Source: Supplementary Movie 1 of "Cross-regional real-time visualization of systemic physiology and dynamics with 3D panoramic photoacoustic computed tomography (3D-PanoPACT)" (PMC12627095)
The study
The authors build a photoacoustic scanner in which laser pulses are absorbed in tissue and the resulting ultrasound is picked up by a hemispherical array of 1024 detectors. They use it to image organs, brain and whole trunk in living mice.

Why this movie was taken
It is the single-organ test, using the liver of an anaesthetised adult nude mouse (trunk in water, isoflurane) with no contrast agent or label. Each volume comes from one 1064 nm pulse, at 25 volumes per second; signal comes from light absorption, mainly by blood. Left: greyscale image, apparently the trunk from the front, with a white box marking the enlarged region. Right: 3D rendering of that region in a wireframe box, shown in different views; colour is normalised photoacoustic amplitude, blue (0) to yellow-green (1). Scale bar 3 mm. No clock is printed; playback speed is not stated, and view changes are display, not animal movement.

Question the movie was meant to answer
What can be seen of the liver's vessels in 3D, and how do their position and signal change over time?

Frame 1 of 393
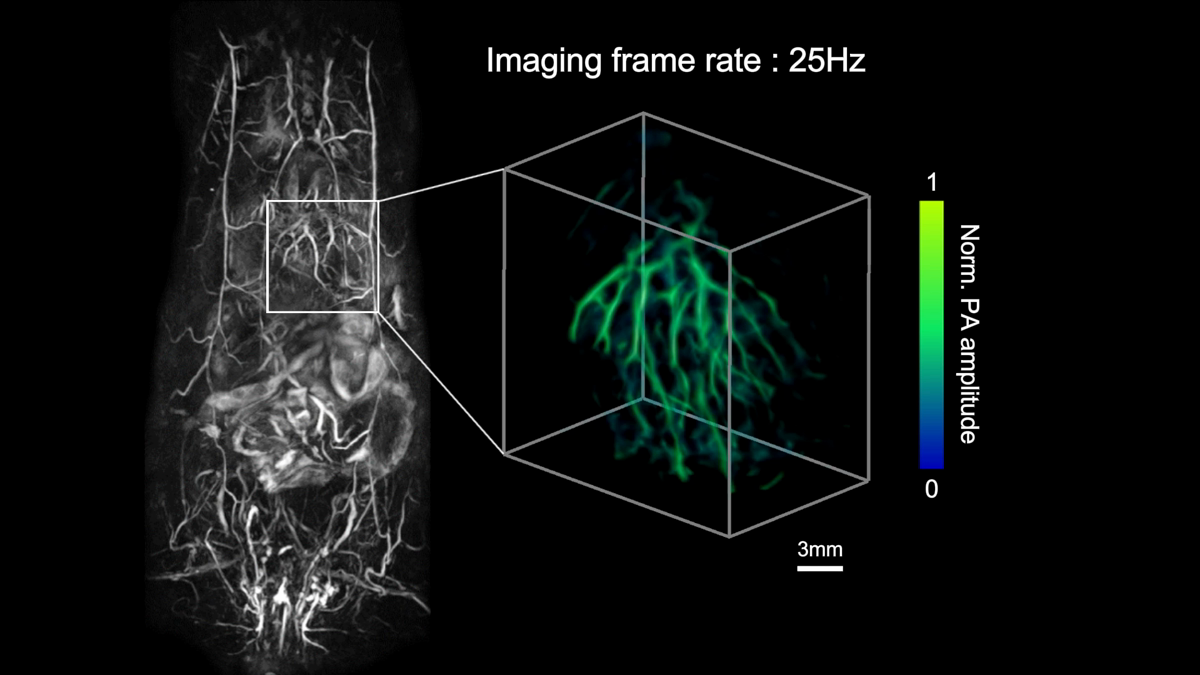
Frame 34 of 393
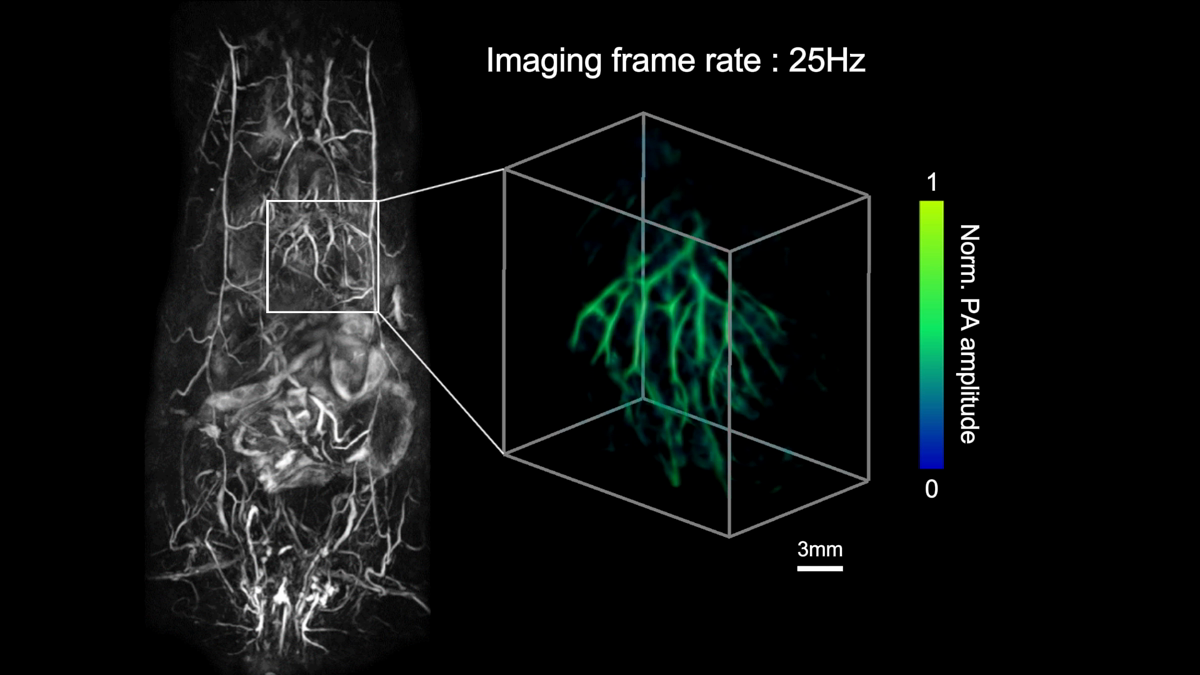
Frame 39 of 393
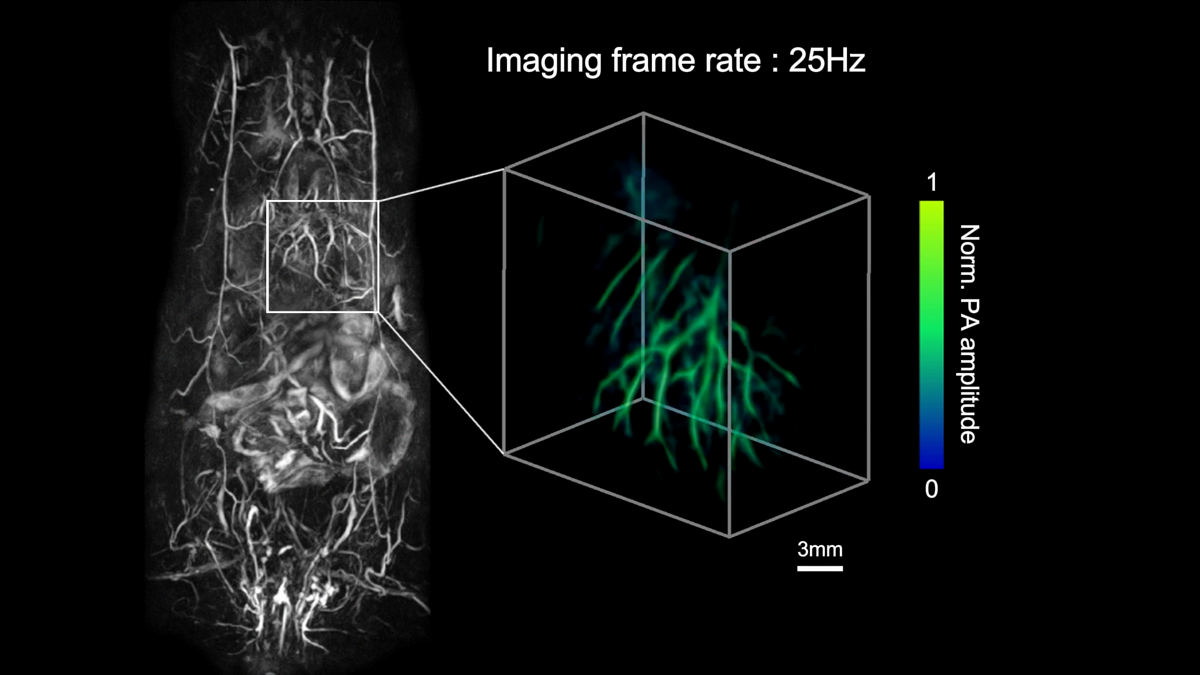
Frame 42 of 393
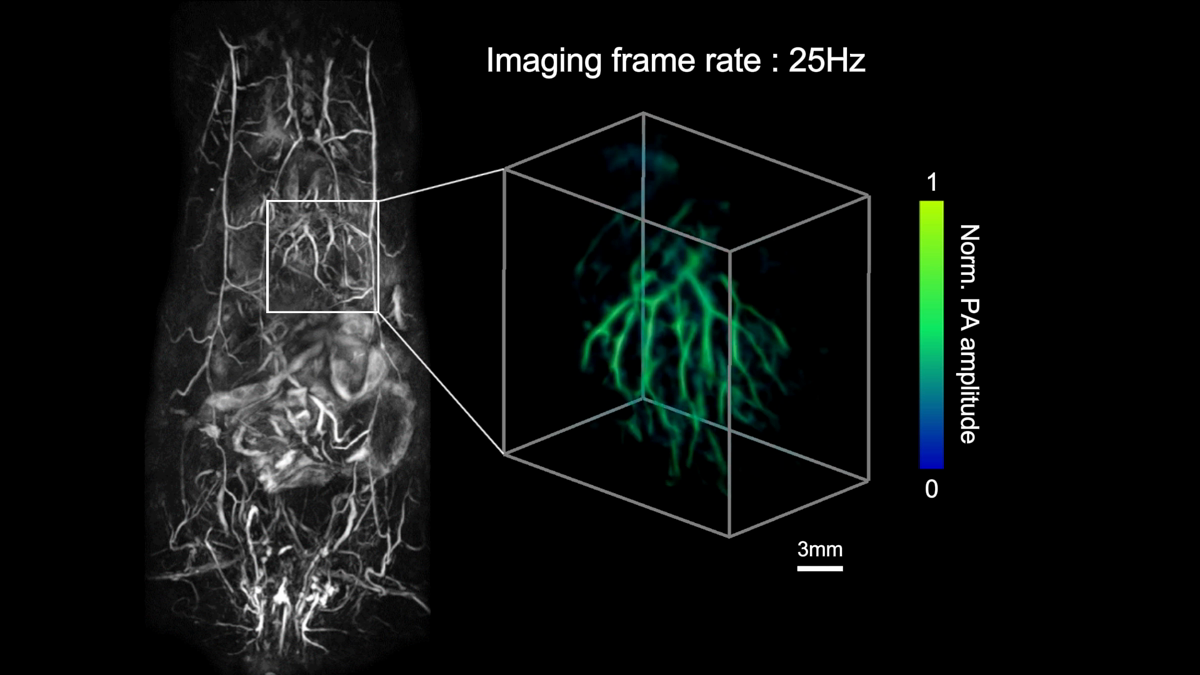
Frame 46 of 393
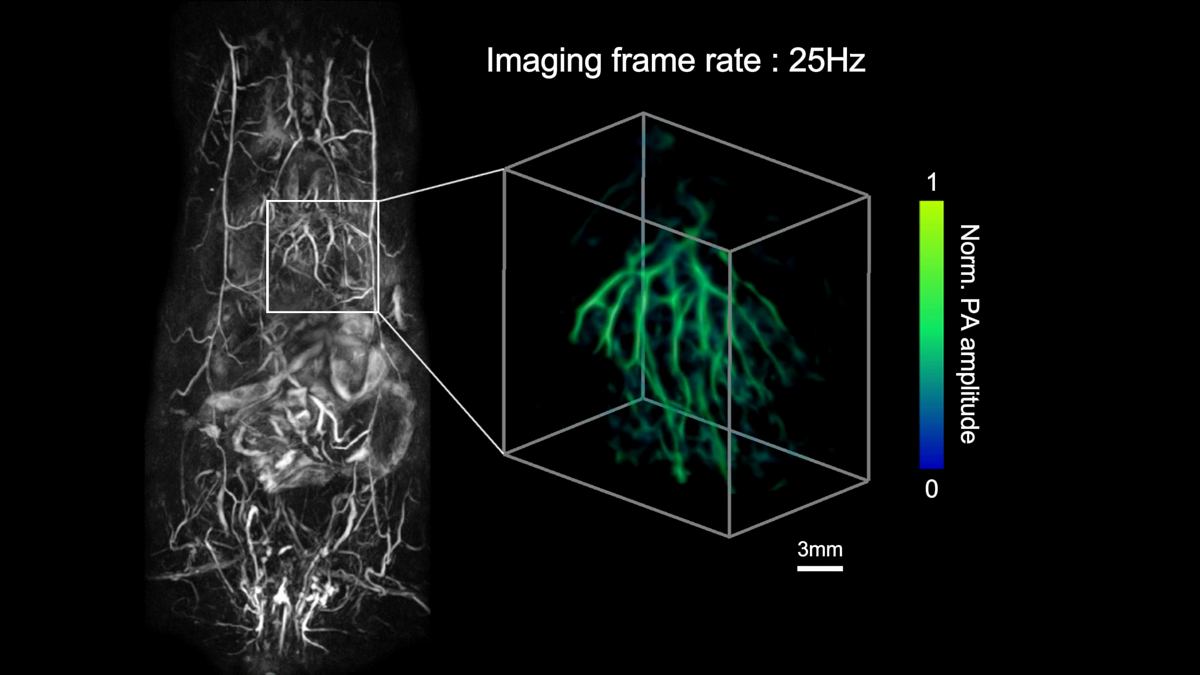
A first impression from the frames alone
The apical trunk vanishes at inspiratory onset, before most of the liver's descent, and returns on recoil. Seen: the curved trunk is joined to the tree at rest (frames 23, 30, 90). It is weak or gone by frame 34, when the liver has moved only about 0.9 mm, and is fading by frame 92. It is missing at peak descent (39, 97) and present again at 45 and 105. The main trunks stay distinct throughout. Descent carries the apex away from the head-side limit of the volume, so the clipping that explains the lost tailward vessels cannot explain this loss. Known from ultrasound in spontaneously breathing subjects: the vena cava just below the diaphragm often narrows on inspiration. Inference: the hepatic venous outflow may narrow or empty as the diaphragm contracts. Alternatives are descending air-filled lung blocking sound or light, or the vessel turning to an angle the hemispherical array records poorly.

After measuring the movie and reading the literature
Liver's top vessel fades slightly, does not vanish
At the start of both breaths recorded in one anaesthetised mouse, a faint vessel tip above the liver's vessel tree looks shorter and dimmer, but the thicker trunk under it stays visible, so the movie does not show a vein closing and the cause of the dimming is untested.

What would be needed to show a vein closing cannot be done here: no raw volumes, no second viewing angle, no diameter, no ventilator control. One test that could be run went against my own first explanation, as below.

The reader saw the curved vessel at the top of the liver tree disappear on inspiration and proposed narrowing of hepatic venous outflow. Something small is there, but the vessel does not vanish.

The film is a 131-frame clip shown three times, so there are two breaths in one mouse. The 'trunk' is a stout stem with a faint hook above it. Following the junction, the hook falls to 0.70, 0.74 and 0.62 of rest at frames 34, 91 and 92, below every resting frame in 3 of 4 onset volumes and in 2 of 2 breaths; frame 33 is unchanged. It looks shorter, and its brightest pixels mostly keep their brightness. At similar displacement on recoil it is 0.97-1.23. The margin is thin: moving the box by 3 pixels leaves only frame 92 separate from all three recoil frames, a wider box shows no loss at frame 34, and streaks beside the hook may inflate recoil values. The stem is never lost at onset or peak, and some outer twigs dim too.

I first put the dip down to the lobe tilting. Affine fits do not support that in the picture plane: rotation at onset is at most 0.6 degrees, and recoil frames, where the hook is bright, rotate more. Local bending, out-of-plane turning, overlap and angle-dependent detection remain untested. I still favour such a visibility effect, at about 70%, because a faint vessel near the display threshold is lost while its thicker neighbour is not. Shadowing and measurement effects are possible. Blood-volume change is not excluded.

The paper weakens the venous reading. Fig. 2a's inspiratory panel shows a stem above the junction. Fig. 2b plots a stem voxel collapsing at inspiration, and the text attributes that slow change to respiratory motion. Fig. 2e labels portal vein and hepatic artery, not vena cava. In Movie 5 the lobe's stem also stays visible through inspiration, while side branches and other head-side liver vessels fade; it holds only one cycle. Fig. S12 concerns gating.

The nearest study, in rats, found portal vein area changing little and another vessel widening on inspiration. Human ultrasound shows displacement can mimic narrowing.

Conclusion: seen, a modest early dimming of one faint segment in two breaths; not seen, disappearance of the trunk; untested, the cause.

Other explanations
1. Narrowing or emptying of a hepatic vein/vena cava: about 6%. For: early in 2 of 2 breaths, phase difference from recoil, no in-plane tilt at onset. Against: trunk retained, no diameter measured, and the paper labels the tree portal vein and hepatic artery (Fig. 2e), with early pulse phase near its stem (Fig. 2f).
2. Shadow from lung, rib or sternum region: about 12%. For: in Movie 5 head-side liver vessels fade beside shallow orange structures. Against: trunk next to the hook does not dim; head-side streaks and cloud become more visible.
3. Box placement, streak overlap or rendering only: about 10%. For: the +/-3 px ranges and wide box. Against: 92 stays separate, and the shorter hook is visible in 34, 91 and 92.
4. Motion within a volume: under 2%; each pulse is about 10 ns.
5. Clipping at the box edge: rejected; the hook moves into the box.

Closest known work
Nearest: PMC9839842 (opened), breathing-gated photoacoustics of rat liver. Same: label-free 1064 nm liver vessels, breathing deformation, voxel changes put down to movement with the diaphragm, vessel area by breathing phase. Differs: rat, gated averages; a vessel abbreviated SEV WIDENS on inspiration and portal vein area changes little, opposite to narrowing. Left as new here: only a small onset dimming of one faint segment, in two breaths of one mouse, cause unknown.
PMC3463481 (opened): 70 patients; vena cava collapses 34.8% on average but moves 21.7 mm tailward, so displacement can mimic a diameter change.
PMC13683954 (opened by keyword): same system, mouse liver; breathing removed by gating in the passage returned.
PMC2678249 (search abstract only): diaphragm contraction shifts splanchnic blood in humans.

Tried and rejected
In-plane whole-lobe tilt as the cause of the onset dip: tested and not supported. Later breaths as replicates: rejected, looped clip. One box over hook plus trunk: mixed two structures, replaced by separate boxes. Peak hook values: not interpreted, contaminated (94 0.77x and 97 0.84x are low; 36, 39, 95 and 98 are high). Fixed thresholds: pixels above 10 were 0.77x, 0.93x, 0.66x and above 40 were 0.65x, 0.34x, 0.54x at 34, 91, 92, but above 40 varies by 23% SD at rest and was already 0.71x at 33. Diameter: not measurable from this blended single view. Movie 5 as a replicate: one replayed, stitched cycle. Template match falls to 0.77-0.93 near peak.

